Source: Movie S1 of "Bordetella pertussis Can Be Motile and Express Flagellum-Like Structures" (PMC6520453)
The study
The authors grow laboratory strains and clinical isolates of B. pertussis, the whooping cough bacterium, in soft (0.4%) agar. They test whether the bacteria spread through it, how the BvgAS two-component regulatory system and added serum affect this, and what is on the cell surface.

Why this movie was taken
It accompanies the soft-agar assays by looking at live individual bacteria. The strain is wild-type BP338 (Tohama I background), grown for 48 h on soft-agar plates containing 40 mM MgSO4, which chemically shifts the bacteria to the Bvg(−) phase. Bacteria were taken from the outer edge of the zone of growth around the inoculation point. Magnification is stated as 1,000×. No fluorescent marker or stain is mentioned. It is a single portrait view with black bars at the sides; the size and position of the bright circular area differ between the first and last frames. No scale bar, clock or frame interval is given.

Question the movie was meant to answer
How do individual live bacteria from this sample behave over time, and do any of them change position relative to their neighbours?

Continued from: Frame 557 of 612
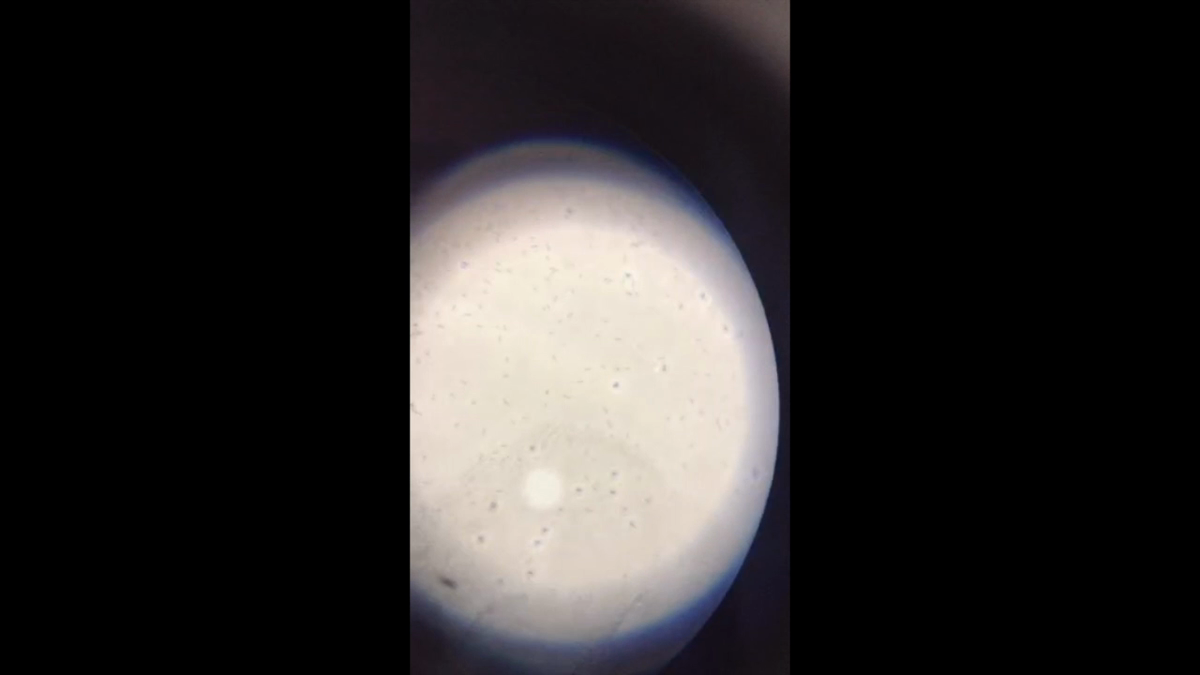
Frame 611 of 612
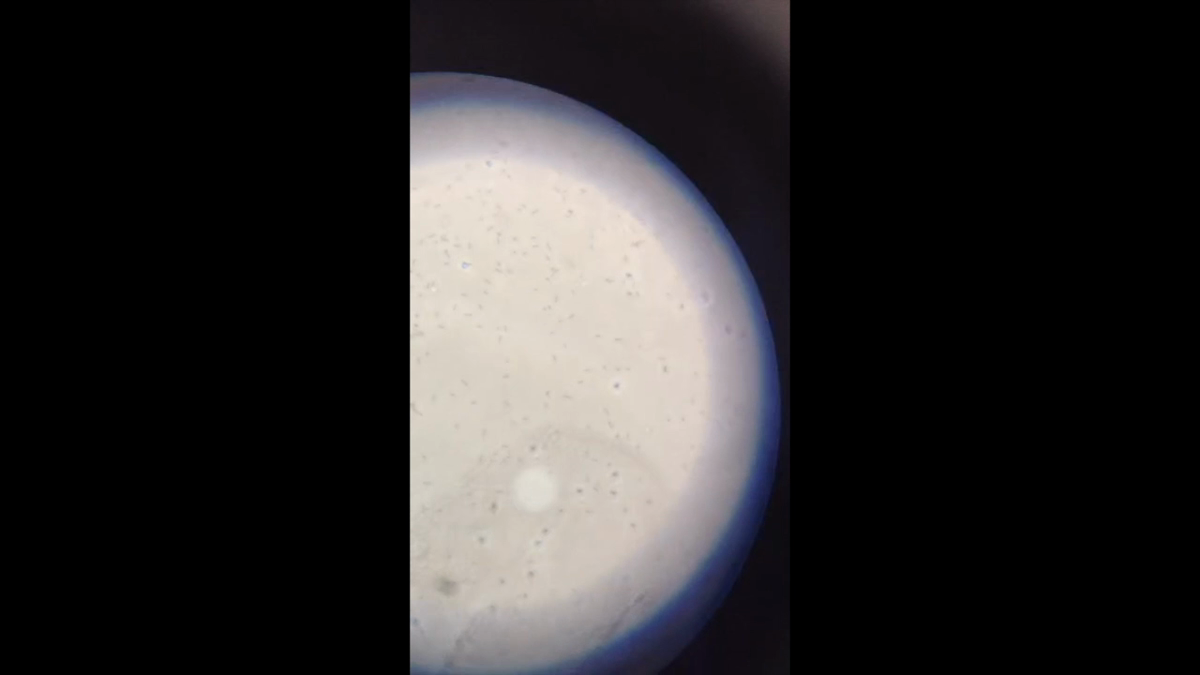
The movie ends with a few bacteria still swimming among a held majority. The straight-running cell adds about three more body lengths before it is lost, and a cell near the rim covers about five body lengths in 1.2 s at ordinary video speed. The body beside the slanted rods still jitters without getting anywhere, as diffusion or a loose tether would allow. The rods in the denser area, the haloed spot among them and the dark spots beside the pale glare keep their spacing and angles, although the light first narrows and then widens to uncover more of them. A few tiny bright points still come and go, and their nature stays unknown.

The Bvg(−) cells examined here are therefore of two kinds: most are attached or trapped, and a minority swims persistently, turns and passes its neighbours in different directions. Swimming at several body lengths per second is what flagella would give, but the frames do not show flagella. Nor do they show that the Bvg(−) phase is required, because no Bvg(+) cells appear for comparison.

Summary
BvgAS controls gene expression in *B. pertussis*: active BvgS passes phosphate to BvgA, which switches on adhesins and toxins. Sulfate quiets BvgS, so these cells should be Bvg(−); in *B. bronchiseptica* this phase permits flagellar swimming. At an assumed 30 frames per second, the movie lasts about 20 s. Most of the sparse, mixed-orientation rods keep one pattern from frame 1 to frame 611, to within about half a body length once their shared drift is removed, so they are attached or trapped. A minority swims. One cell passes the thicker rod and curves on for about 12 body lengths by frame 109 (3.6 s). Between frames 217 and 251 (7.2 to 8.4 s), one runs about 12 body lengths past the slanted rods, and two pass in opposite directions near the dark fragment. By frames 291 to 369 (9.7 to 12.3 s) about ten moving bodies can be followed at a time among some 110 held spots. Another rounds a bend near frame 371, three meet and separate near frame 425, and one runs about 18 body lengths from frame 483 to 577. Typical speeds are three to nine body lengths per second.

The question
The movie answers this: most recognisable bacteria do not change position relative to their neighbours, but a minority clearly does. The swimmers' distance grows nearly in proportion to time, unlike a jostling body beside the slanted rods, so diffusion does not explain them. They move at once in different and even opposite directions between close neighbours, so a shared current does not either. Individual Bvg(−) cells can therefore propel themselves. The movie does not show flagella, give absolute speeds without a scale and clock, or compare Bvg(+) cells. Swimmers out of focus or hidden by the changing light are missed, so the moving share, about one in ten objects at best, is rough.

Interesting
1. Held and swimming cells lie within a few body lengths of each other. Sticking after sampling, lost filaments or flagellar expression by only some cells could divide them. I am confident that both kinds exist, but not why. Label flagellin and track the same cells on untreated and blocked glass.

2. Swimmers move at several body lengths per second although *B. pertussis* has been called non-motile. Flagella are the likely engine, with moderate confidence. Track a flagellin mutant, a Bvg(+) culture and cells given a proton-gradient uncoupler, with killed cells and beads to measure diffusion and flow.

3. Some swimmers run nearly straight, some curve and at least one turns back. Curving may come from swimming close to glass, or the cells may change direction actively; my confidence in either is low. Record at fixed light and focus, at known frame rate and scale, away from and near the glass, with and without a chemotaxis mutant.

